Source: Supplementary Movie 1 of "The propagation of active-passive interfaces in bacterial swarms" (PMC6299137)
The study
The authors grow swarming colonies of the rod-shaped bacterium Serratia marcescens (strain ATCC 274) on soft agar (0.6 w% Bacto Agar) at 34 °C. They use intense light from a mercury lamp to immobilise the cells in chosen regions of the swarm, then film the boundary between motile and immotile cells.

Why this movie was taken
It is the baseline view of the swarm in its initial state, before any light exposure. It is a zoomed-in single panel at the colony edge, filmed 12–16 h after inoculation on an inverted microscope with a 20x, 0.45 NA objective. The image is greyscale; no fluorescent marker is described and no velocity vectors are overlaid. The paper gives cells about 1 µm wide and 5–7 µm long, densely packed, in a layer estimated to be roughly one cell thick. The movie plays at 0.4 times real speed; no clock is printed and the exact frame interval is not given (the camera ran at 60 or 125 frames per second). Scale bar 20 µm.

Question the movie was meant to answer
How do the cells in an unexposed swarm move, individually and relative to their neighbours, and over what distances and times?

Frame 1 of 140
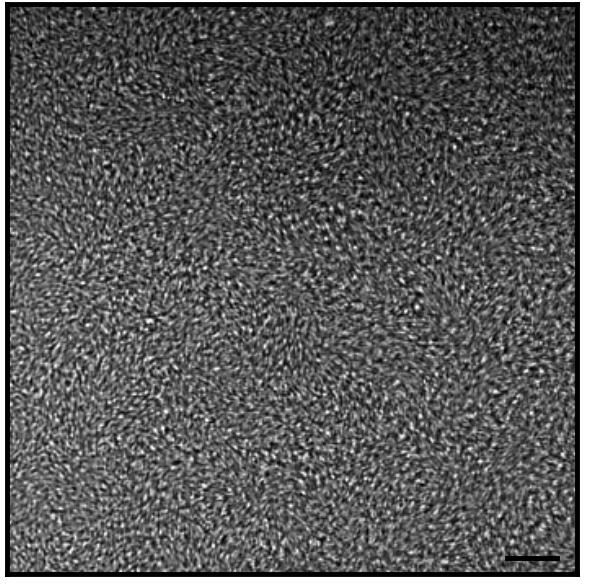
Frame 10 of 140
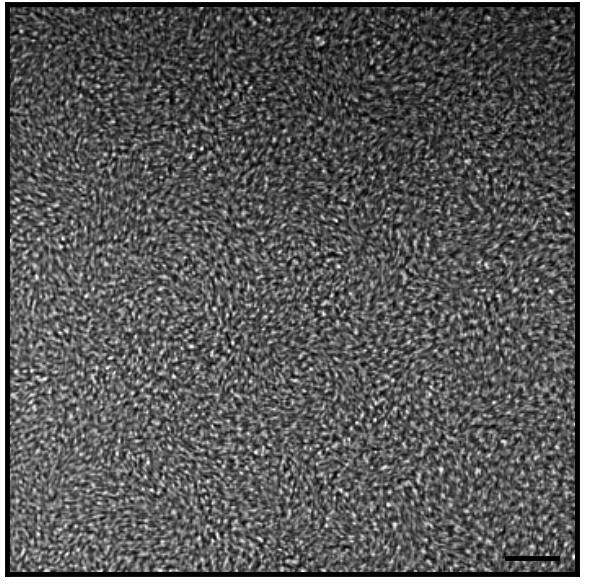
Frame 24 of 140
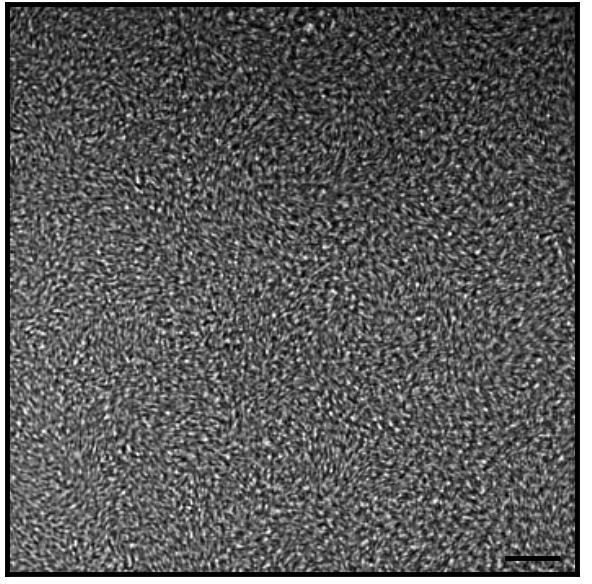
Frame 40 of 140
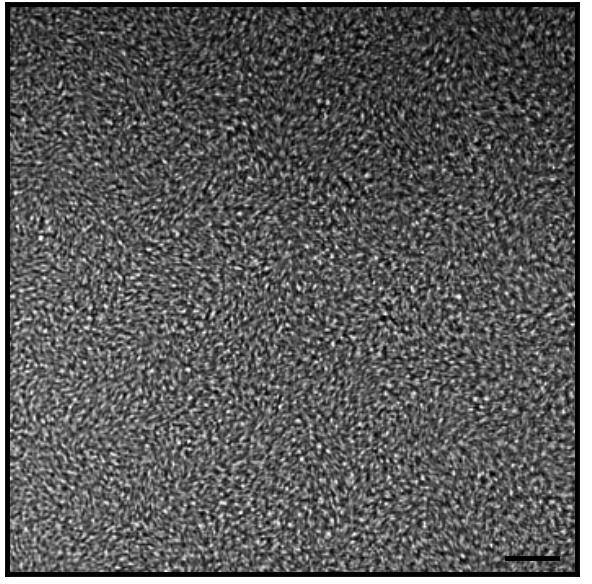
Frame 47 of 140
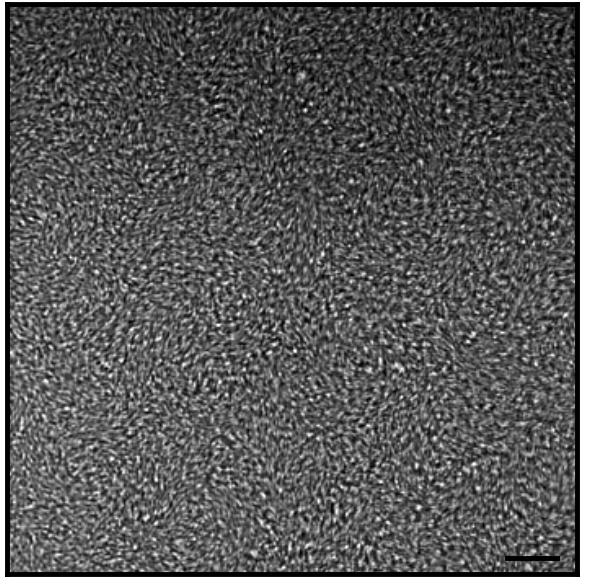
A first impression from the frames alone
Orientation memory is about half the velocity memory, which may follow from rod symmetry and coherent turning. The notes treat 'flow outlasts alignment' as a physical difference: velocity at a fixed place lasts about 8-9 frames, rod orientation 4-5. A rod's axis has no head or tail, so its correlation follows twice the turning angle while velocity follows the angle once. If both turn together at a steady rate, orientation memory should be about half of velocity memory; if turning were diffusive it should be about a quarter. The observed ratio is close to half. The whirl rate in the notes (about 1.3 µm per frame at 10 µm, or 0.13 rad per frame) would also cut axial correlation to about one third in 4-5 frames. Much of the apparent difference could therefore be geometry, with rods and flow turning together and smoothly over these times. The values come from one movie and rod contrast is noisy, so this is an inference.

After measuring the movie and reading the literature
Cell alignment trails the flow in a swarm
In one bacterial swarm the flow direction is remembered somewhat longer than the cells' alignment, but once the rods' head-tail symmetry is allowed for the order reverses: the cells' axis outlives the flow's axis and trails it by about three frames.

The reader proposed that rods seem to forget alignment twice as fast as flow forgets direction because a rod has no head or tail, so its correlation follows twice the turning angle, with rods and flow turning together.

What could not be tested: a second assured colony, single tracked cells, an independent flow tracer, a noise-matched synthetic, and the bend mechanism.

Velocity memory is as stated, about 9.3 frames. The rod value is not robust: read from lag zero it ranges from below 1 to about 6 frames with filter choice. Excluding the noisy short lags at a matched window, the fall from the lag-2 value to half takes 6.0 frames for velocity direction, 2.6 for velocity as an axis and 4.1 for the rod axis, in that order in 8 of 8 space-time blocks of this one movie. Following the flow keeps the order. Rod time exceeds the velocity-axis time in 12 of 16 filter settings; the four exceptions, and one more in a check, are heavy-blur settings with little persistent signal.

So the first half of the argument holds. Treating flow as an axis cuts its memory to just under half, not a quarter, and rod turning accelerates with lag, so turning is smooth. The stated refutation, velocity cos2 outlasting rods, did not happen; the opposite did. Symmetry therefore over-explains the gap.

The second half is not supported. Rod and flow-direction turning correlate at 0.01 here, against 0.63 in a cleaner synthetic swarm of slaved rods; Movie 4's last clip shows a weak 0.01-0.11. Rods match best the flow three frames earlier (8 of 8 blocks), which the synthetic does not reproduce. They rotate weakly with local vorticity (r = 0.26), but the model explains only 19% of their change. PIV noise could hide some common turning, since flow turning hardly relates to vorticity either (0.03).

Pooled Movie 4 repeats the order, with a lag of five frames, but may be the same colony; Movies 2, 3 and 6 could not test it.

Measured: memories, lag, and little common turning. Inferred: that flow gradients turn the cells as in an active nematic while the wider pattern turns the flow sooner.

The source paper plots velocity memory only, in what I read (Figs 2 and 4 unopened). A Bacillus subtilis study reports director 0.25 s and velocity 0.30 s, so the modest gap is known. The axial reversal and the rod lag were not found in print, in a limited search and one colony's data.

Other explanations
1. Pure geometry, rods and flow turning together (the reader's claim), about 15%. For: cos2/cos near half; turning smooth; rods partly align with flow, more where it is fast (0.34 at 3.5-6 px per frame); Movie 4's last clip shows weak common turning (0.01-0.11; sine measure 0.08-0.19). Against: rod/cos2 is 1.56 rather than 1; the rods lag; in the slaved synthetic the pipeline makes rods SHORTER than velocity cos2 (2.9 against 3.9), so that bias runs the other way.
2. PIV noise shortens velocity cos2 and hides common turning, about 12%. For: per-frame peaks are low (0.28 against control 0.16); flow-direction turning barely correlates with vorticity either (0.03); the synthetic is cleaner than the movie, so 0.63 is an upper reference. Against: smoothed vectors keep tau at 5.2-5.3; Movie 4, with higher frame correlation, keeps the order.
3. 'Flow outlasts alignment' as a separate physical fact, about 5%. Reverses when both are treated as axes.
4. Fixed pattern or compression lengthening rod memory, about 5%. Time mean removed; a second estimator agrees on order. For: slow sites keep rod memory longer (4.57 against 3.86 frames).
5. Motion blur: predicts a peak in shared frames; none seen.
6. Diffusive turning, about 3%: ratio not a quarter, growth faster than linear.

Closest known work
PMC11135144 (Soft Matter 2024; opened in passages) is the nearest: Bacillus subtilis swarms, director time 0.25 s and velocity time 0.30 s, ratio 0.83 against 0.68-0.79 here. Same: velocity moderately outlasts alignment, so that part is known. Left as new: the order reverses against velocity cos2, and the rod axis trails the flow axis; neither appears in the passages I read. It cites Li et al. on defects in Serratia swarms, which I could not find or open.
PMC6299137 (source; opened): velocity time only.
PMC13044720 and PMC10321743 (search results only): director correlations and equations for non-bacterial active nematics.
Searches 9, 10, 33, 34, 37, 38, 39.

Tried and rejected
First PIV run returned nothing; the second was dominated by false peaks (45% of vectors beyond 12 px) and discarded. The reader's rod time of 4-5 frames was rejected as a physical constant because lag-0 noise sets it. Movie 6 rejected: tracking barely above control. Single-step turning correlation (0.006) was repeated on fast, ordered sites with offsets and a synthetic positive control.
Results against the reading: heavy-blur rod settings give rod times equal to or below velocity cos2 (4 of 16; 4.1-4.3); weak positive common turning in Movie 4; low explained variance and no simple strain response; flow turning barely related to vorticity (0.03); Movie 6 shows no lag; Movie 4's lag is -5 rather than -3; synthetic cleaner than the movie (lag-1 image correlation 0.58 against 0.15).

